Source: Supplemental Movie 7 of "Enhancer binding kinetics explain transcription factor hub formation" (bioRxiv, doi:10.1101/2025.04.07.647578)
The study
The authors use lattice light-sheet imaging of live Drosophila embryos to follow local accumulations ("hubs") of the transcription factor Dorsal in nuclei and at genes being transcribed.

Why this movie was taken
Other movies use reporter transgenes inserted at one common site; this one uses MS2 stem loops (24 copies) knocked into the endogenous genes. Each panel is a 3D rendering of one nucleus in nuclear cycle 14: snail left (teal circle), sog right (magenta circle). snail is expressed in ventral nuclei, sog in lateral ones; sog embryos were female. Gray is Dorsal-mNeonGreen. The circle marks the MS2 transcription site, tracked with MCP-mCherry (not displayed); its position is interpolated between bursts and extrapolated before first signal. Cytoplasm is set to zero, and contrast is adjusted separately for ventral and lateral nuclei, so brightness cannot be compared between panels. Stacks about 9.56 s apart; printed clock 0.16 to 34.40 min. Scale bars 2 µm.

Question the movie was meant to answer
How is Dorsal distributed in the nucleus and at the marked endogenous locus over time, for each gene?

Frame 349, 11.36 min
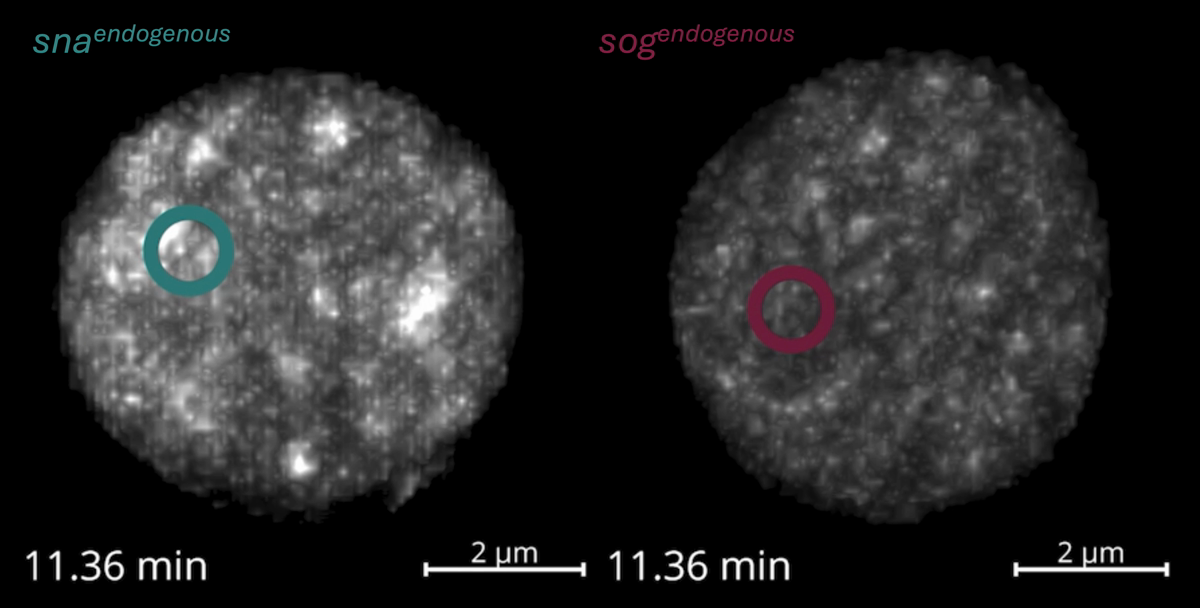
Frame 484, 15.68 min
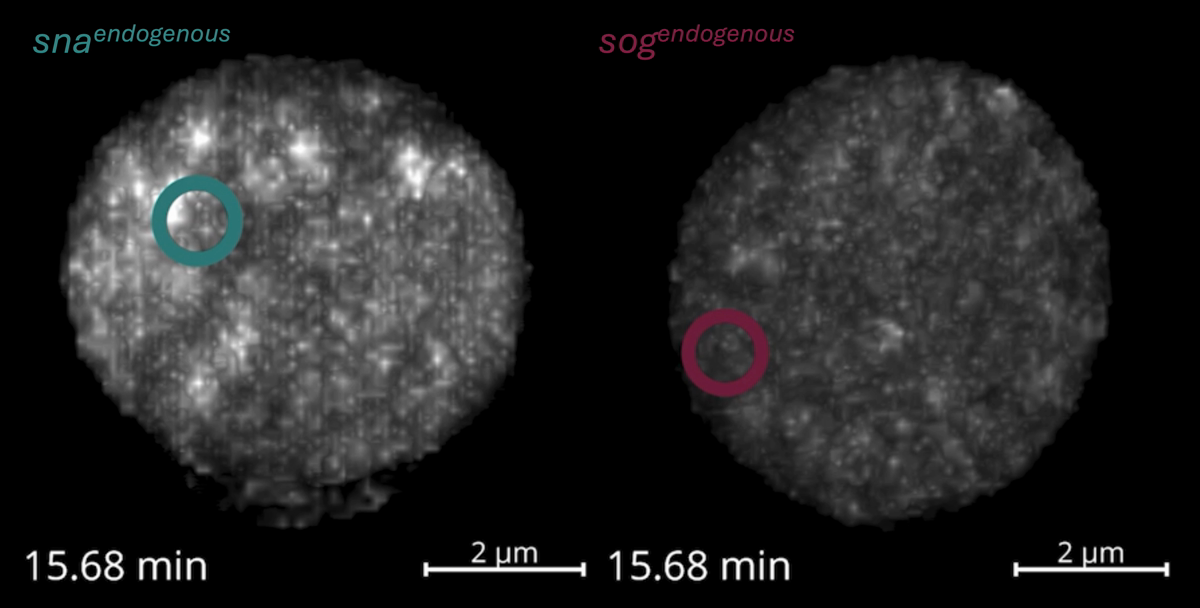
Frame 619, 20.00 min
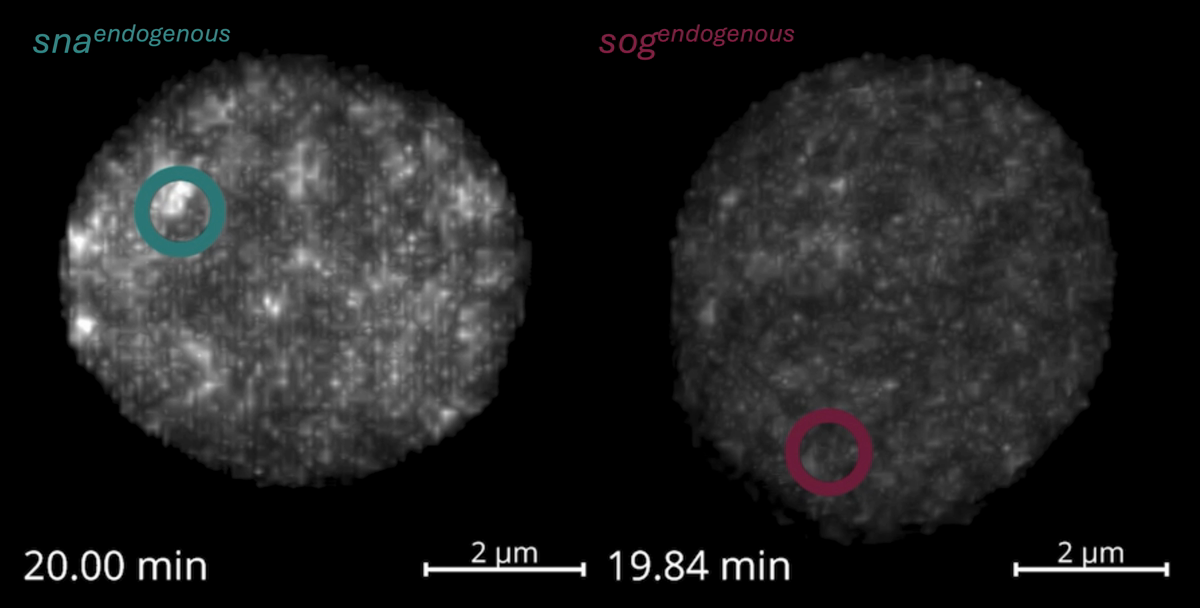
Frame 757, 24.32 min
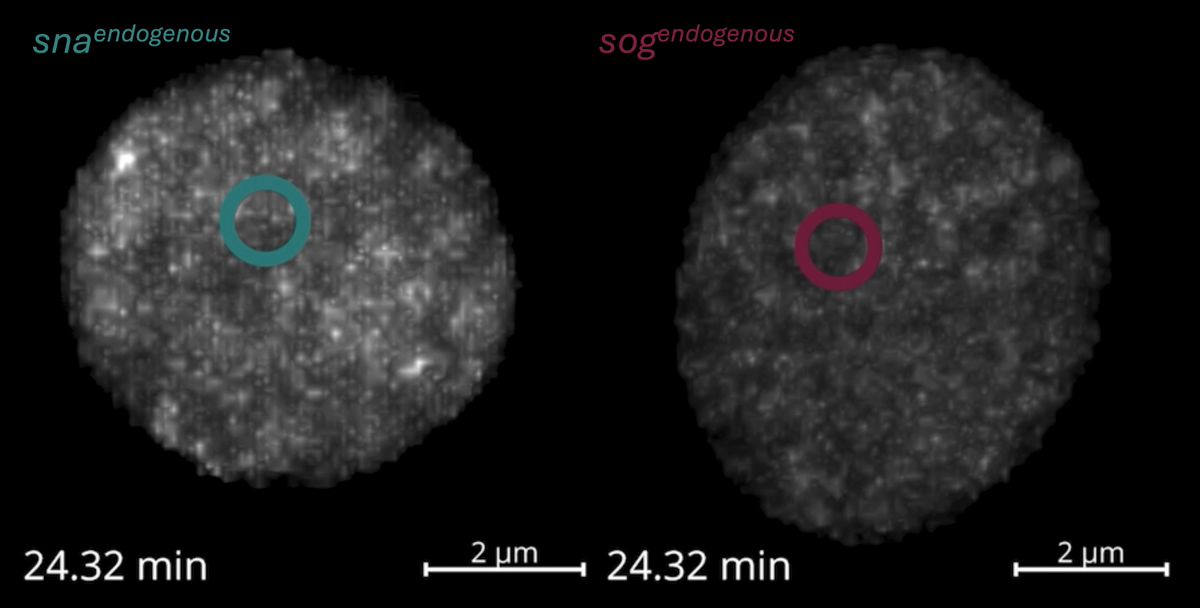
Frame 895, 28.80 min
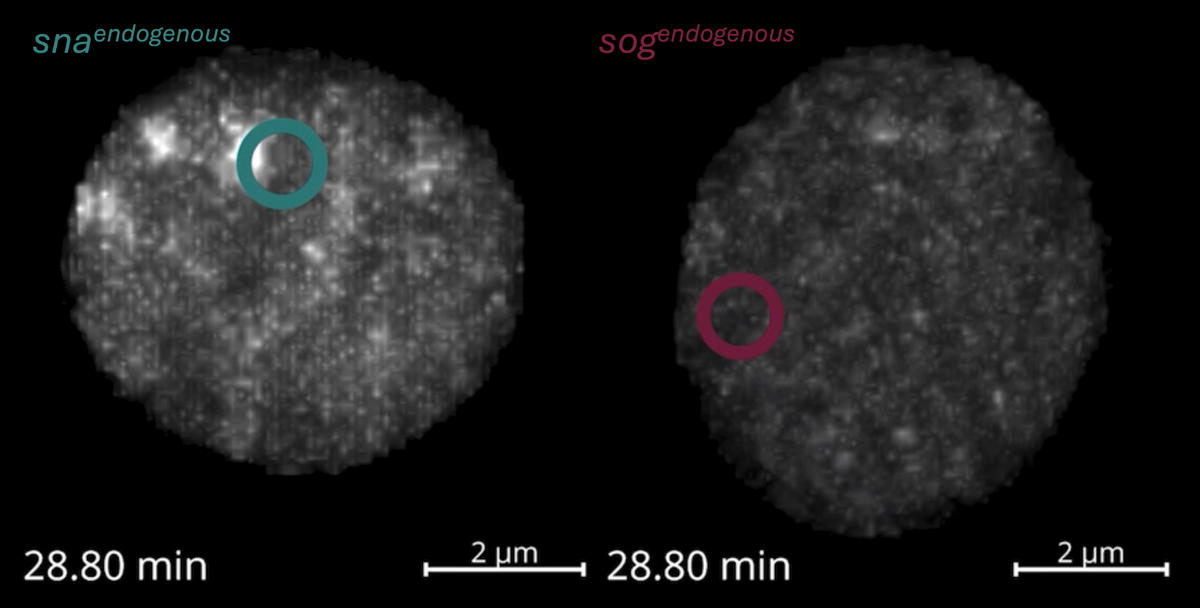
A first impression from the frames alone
Dorsal at snail sits repeatedly on the margin-facing side of the marked transcription site, not centred on it. Seen: dense Dorsal covers the margin-facing part of the marker at 10.88, 11.84, 12.80, 14.88, 15.68, 16.80, 20.00, 21.76, 23.68, 28.64-28.80 and 32.48 min, with few exceptions (centred at 20.64, opposite side at 25.60). The preferred side stays similar for about 20 min while snail moves inward. Before about 10 min the offset direction is more variable. Inference: an untracked locus should give offsets in random directions. A constant direction suggests either a fixed registration or chromatic shift between the MCP-mCherry and Dorsal channels, or a real arrangement in which Dorsal gathers on enhancer or neighbouring chromatin beside the nascent RNA. It matters because a fixed shift would make hub strength at snail underestimated, while a real one would separate hub from transcription site.

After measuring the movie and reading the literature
Off-centre Dorsal at snail: ring placement suspect
In one nucleus the bright Dorsal patch does sit to one side of the ring marking snail, but in the only movie that shows the tracked RNA spot the ring misses that spot by a similar distance, so the shift cannot be read as biology, although its cause in this nucleus is untested.

What cannot be tested comes first: Movie 7 hides the MCP channel, so the distance from nascent RNA to Dorsal is unmeasurable here. Only ring to Dorsal can be measured, in one snail nucleus.

That offset is present. From 9.9 to 32.5 min the Dorsal centroid lies 47 nm left and 44 nm up of the ring centre, outward in 85% of 142 stacks. Virtual rings at equal depth in the same nucleus give -5 nm. sog gives -3 nm. "Margin-facing" is not established: as snail's outward direction turns from left to up, the upward part stays near 40 nm, and an image-fixed direction fits at least as well.

Movie 6, the one movie displaying MCP, shows why caution is needed. There the RNA spot lies 52 nm right and 45 nm down of its own ring in 93 bright stacks, R=0.85. No second colour is involved. Rings there move in 0.106-um steps, as snail's does in x, and half a voxel is 53 nm. A ring can thus miss its own spot by as much as the snail offset. That is seen in 1 of 1 movies; that the same error acts in Movie 7, and that rounding causes it, is inference.

Several measurements go against it. The sign is opposite to Movie 6. Snail's y positions are only partly on the grid. Only 3 of 9 panels are locked in both axes, and the two Dorsal ones among them do not shift by half a voxel in both. After subtracting a fitted half-voxel shift, 20 nm outward remains at 9.9-20.7 min, when a bright patch visibly runs under the ring. Movie 6's error is also outward, so it may depend on position.

No panel of 12 in four other movies matches snail's outward offset (-42 to +18 nm), but 3 of 12 hold a steady direction of 29-39 nm, two inward and one outward, against 44 nm for snail's whole movie. Steady offsets are therefore not special to endogenous snail, and they do not share one margin-facing rule or one vector. Session-specific colour shift remains open: the Methods passages read mention no channel registration.

I give ring placement 45%, real arrangement 25%, colour registration 15%, another hub in projection 10%, interpolation or clipping 5%. The paper already says hubs are slightly offset and averages over a 0.5-um sphere; the Zelda study PMC11042322 found centroid distance insufficient for amorphous hubs. Figure S3E looks near-centred for endogenous snail. What remains is a caution: geometry below about 100 nm should not be read from these rings.

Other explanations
1) Real arrangement, Dorsal centred beside the nascent RNA (about 25%). For: larger offset at 9.9-20.7 min, an off-centre patch running under the ring in frames 369 and 521, slow memory in x, virtual rings negative. Against: 1 nucleus; the other two full sna panels point inward; a better image-frame than margin-frame direction; the published average for endogenous snail looks near-centred by eye, though averaging would hide offsets in random directions. 2) Chromatic or registration shift (about 15%). For: two cameras behind a dichroic, no channel registration in the Methods passages read; image-fixed direction. Against: no common vector over 12 panels, but sessions may differ, so not excluded. 3) A different hub above or below in the 3D rendering, or an adjacent hub (about 10% alone): no z available; a bright neighbour lies 0.75 um out on the mean map. 4) Interpolated positions or margin clipping (about 5%): straight interpolation runs at 0.16-1.92, 25.28-27.84 and 32.96-34.40 min only; clipping fits the first 3.5 min, not later.

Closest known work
Nearest: the source preprint 10.1101/2025.04.07.647578 (opened), which already states slight hub-MS2 offsets and averages them over 0.5 um; no direction. Next: PMC11042322 (opened, passages; same kind of experiment, Zelda hubs at Antp-MS2): pairwise hub-centroid to MS2-centroid distance was insufficient to describe interactions, so overlap with a 0.5-um sphere was used; no direction. PMC6307861 (opened, passages; Bicoid and Zelda hubs at active loci): averaged windows and control windows; no directional analysis in those passages. PMC10629816 and PMC10462181 not opened, leads only. What is left as new: a measured direction in one nucleus, and the finding that the drawn ring misses its own MCP spot in Movie 6; neither is a biological finding.

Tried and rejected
Chance texture and margin gradient after 10 min: rejected by virtual rings. Common image-frame vector across panels: not found. Magnification error in Movie 6: weak, r=0.26-0.27, neither shown nor excluded. Gaussian fits to the snail mean map put centres 270-800 nm out, outside the opening, and were not used. Simulated spots: the centroid is nearly exact to 76 nm and compresses beyond, so large displacements are underestimated. First control script failed, rerun. First Movie 6 scale was wrong, corrected to 76.5 px/um. Bootstrap blocks under-sample window ends, so some intervals are lopsided. Against 'no repeat': Zelda +1zld bright stacks are 30 nm outward, 72%, R=0.49; and whole-movie snail (44 nm, R=0.42) is not far above the three steady panels. An earlier wording of this report, that no other nucleus shows such an offset and that the ring is the main cause at 65%, was too strong and is withdrawn.

